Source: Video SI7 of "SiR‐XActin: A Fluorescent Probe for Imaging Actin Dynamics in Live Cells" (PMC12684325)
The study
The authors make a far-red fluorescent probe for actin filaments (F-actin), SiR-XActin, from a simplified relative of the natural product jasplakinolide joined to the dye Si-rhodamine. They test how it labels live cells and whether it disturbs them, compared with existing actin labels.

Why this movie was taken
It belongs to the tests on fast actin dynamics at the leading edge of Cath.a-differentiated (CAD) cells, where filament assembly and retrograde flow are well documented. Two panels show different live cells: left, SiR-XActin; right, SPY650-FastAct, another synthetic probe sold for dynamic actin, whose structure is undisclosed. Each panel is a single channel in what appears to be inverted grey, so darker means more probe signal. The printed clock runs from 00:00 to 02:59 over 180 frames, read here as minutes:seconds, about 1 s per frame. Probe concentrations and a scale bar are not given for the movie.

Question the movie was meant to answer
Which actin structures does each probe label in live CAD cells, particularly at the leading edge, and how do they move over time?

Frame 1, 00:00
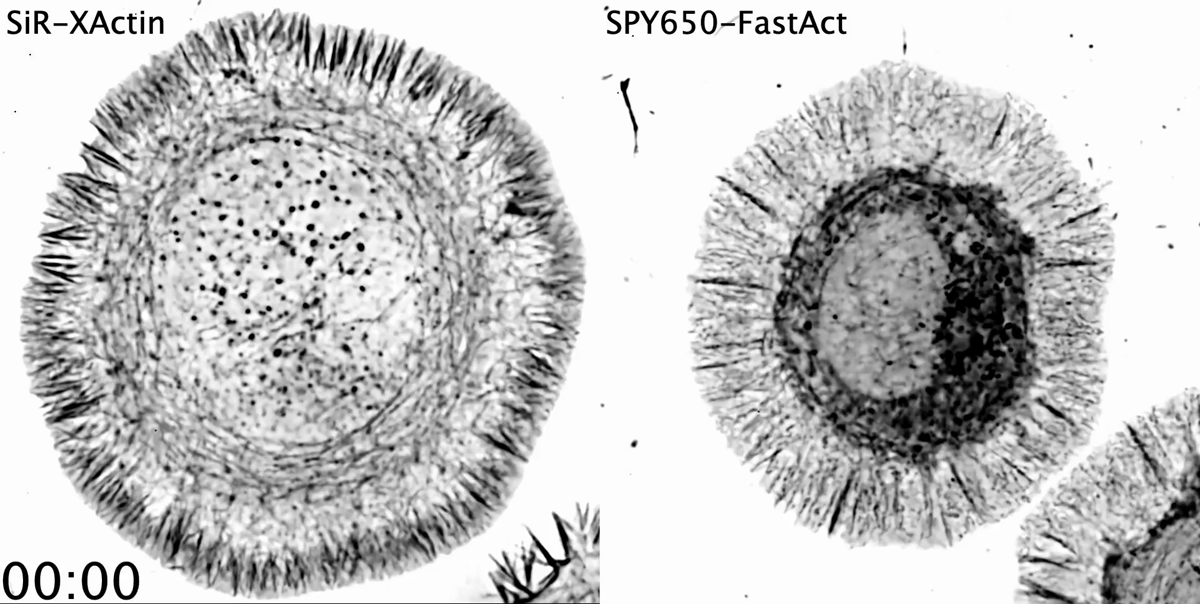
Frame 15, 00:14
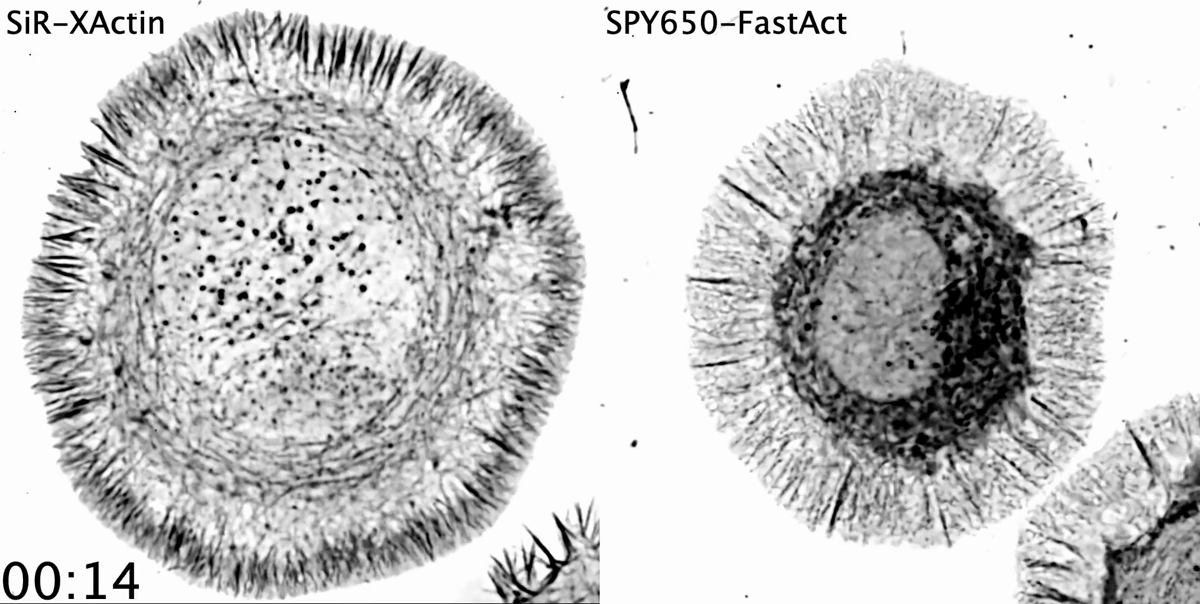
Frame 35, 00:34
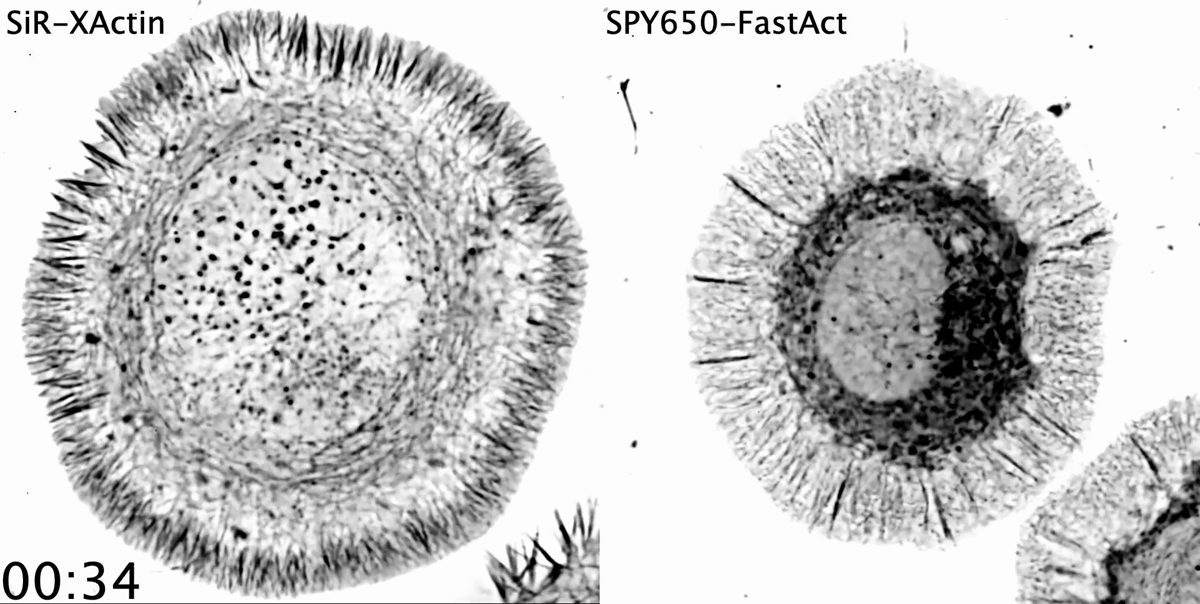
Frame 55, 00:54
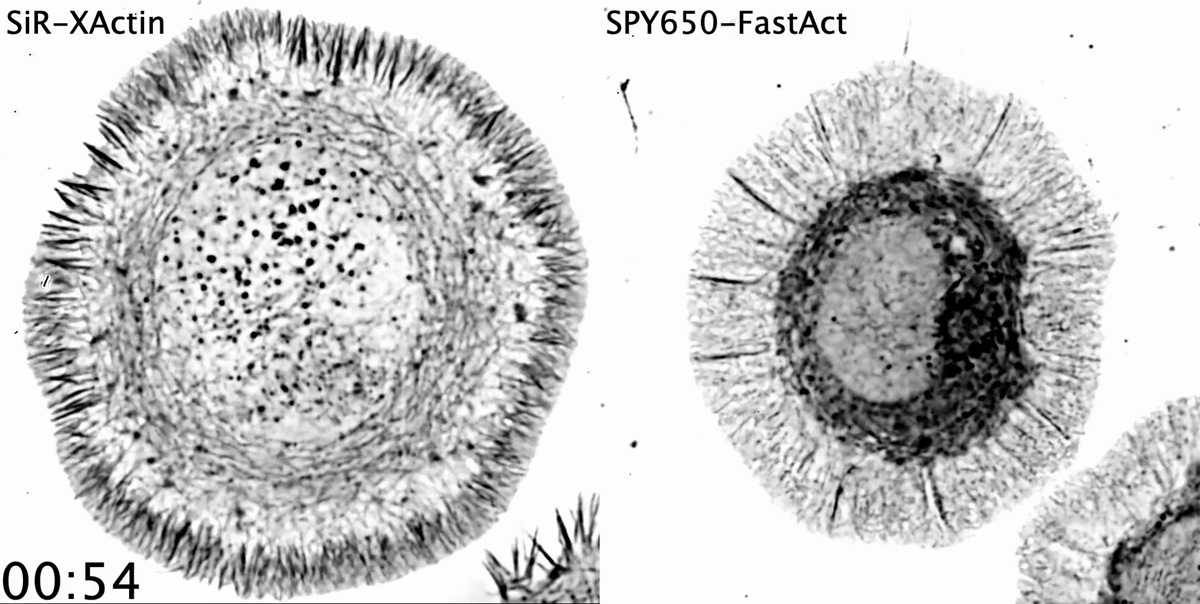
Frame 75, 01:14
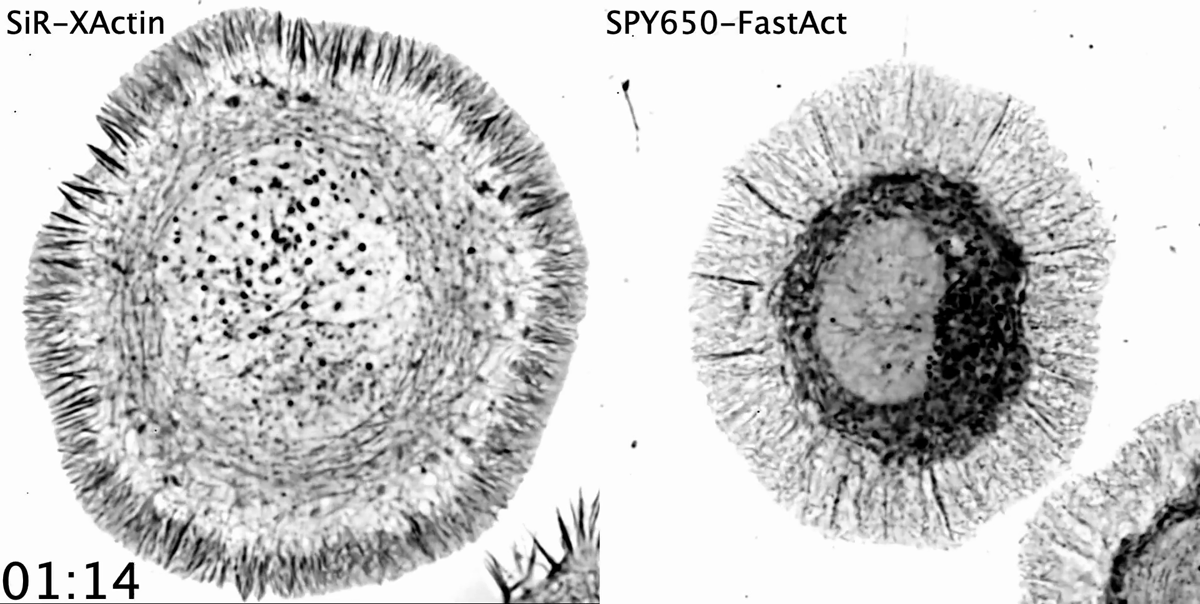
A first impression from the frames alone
Retrograde flow slows progressively in both cells, more in the SiR-XActin cell, without overall rim collapse. Seen: the notes' measurements fall from about 13% to 5% of the cell radius per minute under SiR-XActin and from 24% to 16% under SPY650-FastAct, while the rims stay nearly fixed. Follows: at a stationary rim, net assembly must fall together with flow. Inference: assembly and flow decline almost in balance, as expected if filament stabilisation starves the monomer pool, or if light damage lowers both. A myosin effect alone should initially let the rim advance. This matters for a probe presented as minimally disturbing, although there is one cell per probe and no control.

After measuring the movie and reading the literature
Actin flow slows steadily during three-minute recordings
In all three cells that could be measured around the whole edge, in movies used to show off a new actin dye, the inward flow of actin fell by about a third to two thirds within three minutes while the edge hardly moved; the cause is untested.

The controls that would identify the cause, unlit and dye-free cells, do not exist here, so what follows establishes the slowing but not its reason.

Actin in these spread CAD cells is built at the rim and streams inward. With a stationary rim, flow speed equals the net rate of edge assembly. Flow slows in 3 of 3 cells that could be measured all round. In the SiR-XActin cell it falls from 69 to 25 nm/s in three minutes, in all 60 sectors; in the SPY650-FastAct cell from 96 to 62 nm/s, also in all 60 near the edge. Kymograph streaks visibly flatten. Different lags agree, time reversal reverses sign and order, and known synthetic shifts are recovered within about 2 nm/s. Debris scarcely moves; the SiR-XActin rim creeps outward by only 1-2 nm/s, while the SPY650 cell's area shrinks by about 4%.

The third cell, in Video SI8, carries SiR-XActin and LifeAct-GFP. Flow falls 38-47% in the first channel and 32-45% in the second, depending on depth, though only about two thirds of sectors agree in the outermost band. The slowing is therefore not one dye's signal. A neighbouring SPY650 cell goes partly against it: it slows near the edge but its innermost band speeds up while its rim retracts.

In one cell, SiR-XActin, the actin band keeps or slightly gains width while flow drops by two thirds. If width reflects speed times filament lifetime, disassembly has slowed with assembly. Stabilisation would do this; acute jasplakinolide slows growth-cone flow to 52% in three minutes, but with edge retraction. Yet SiR-XActin had been on for two hours and was washed out, whereas SPY650 remained. Projected backwards, that cell's decay would exceed the fastest published cell about a minute before frame 1, hinting that it began with imaging. I favour dye-mediated light damage, at about 45%; SiR dyes can be phototoxic. Against it, SI8 was sampled eight times less often yet slowed comparably, with unknown exposure, and peroxide speeds flow elsewhere. Probe stabilisation, cooling or the serum-free wash remain open.

'More under SiR-XActin' holds only for the two cells shown; the second SiR-XActin cell falls close to the SPY650 one. Nor is the reader's argument against myosin decisive, because membrane tension can hold a spread rim.

The paper averages flow per cell and finds no difference from LifeAct-GFP. That comparison may stand, but it hides a within-movie change comparable to the spread between cells, and the SiR-XActin cell ends below every plotted point. The claim of minimal disturbance is neither refuted nor fully tested by these movies.

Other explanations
1. Probe-driven filament stabilisation with monomer starvation (about 25% as main cause). For: 500 nM jasplakinolide makes growth-cone flow decay exponentially, to 52% at 3 min (PMC3281045); near-constant band width fits slowed disassembly. Against: probe had been on for 2 h and was washed out, so a fresh 3-min decay is not expected; jasplakinolide made the edge retract, whereas the SiR-XActin edges hold; Fig. 5d shows no mean difference from LifeAct-GFP cells. Light-promoted stabilisation by the probe is not excluded.

2. Cooling, wash or serum change as cells settle (about 20%). For: cells are moved to serum-free HEPES medium, with a wash just before imaging for SiR-XActin. Against: stage incubator at 37 °C; the extrapolated onset in one cell is close to frame 1.

3. Lower myosin II pull or rising membrane tension (about 7%). The first reader's argument that the rim should advance is not decisive: in a fully spread cell a tense membrane can hold the rim. SiR-XActin rims do creep out slightly; the SPY650 rim creeps in. Myosin was not measured.

4. Chance fluctuation between slow and fast states (about 3%). Against: all 3 cells slow, nearly all sectors in two of them.

5. Measurement artefact (below 1%): see controls.

'More under SiR-XActin' holds for the two cells shown (-64% vs -35%), but absolute falls are similar (44 vs 34 nm/s) and the second SiR-XActin cell (-38 to -47%) lies near the SPY650 cell. A probe difference is not supported.

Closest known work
Nearest opened: PMC3281045 (passages), jasplakinolide on Aplysia growth cones; flow decays exponentially to 52% at 3 min and 30% at 9 min, from reduced turnover and monomer depletion. Same: decay over minutes of similar size. Differs: acute drug, edge retracts, other cell. Left as new: similar-sized slowing in CAD cells 2 h after adding a probe described as minimally disturbing, and with a second probe, with the edge nearly fixed.
PMC11503488 (passages): phototoxicity of rhodamine and SiR dyes; a gentler actin dye avoided filament shrinkage and fracture. No retrograde-flow measurement in the passages read.
PMC3410878 (passages): H2O2 enhances lamellipodial flow; opposite sign, longer times.
PMC5299216 (abstract only): submicromolar jasplakinolide slows beads on the lamellipodium of Swiss 3T3 cells.
Searches in checks found no report of flow slowing during imaging with these probes or in CAD cells; the CAD flow papers cited by the source were not found or read.

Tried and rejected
Stage drift. Repeated frames. Lag bias, matcher bias and texture loss. Feature-following bias (fixed bands). Bleaching as the cause of apparent slowing: SiR-XActin near-edge signal does not fall, and LifeAct-GFP agrees. Failed or dropped: a first flow script gave no output; part of a check crashed after the SI8 result and was redone; the SI8 gap between GFP and SiR-XActin onset could not be measured (NaN); SPY650 segmentation first merged with its neighbour and was redone; the binding-delay idea failed in the SPY650 cell; SPY650 band width is not readable because its signal rises steadily into the cell centre. Not run: light-dose, unlit and dye-free controls (no such movies).

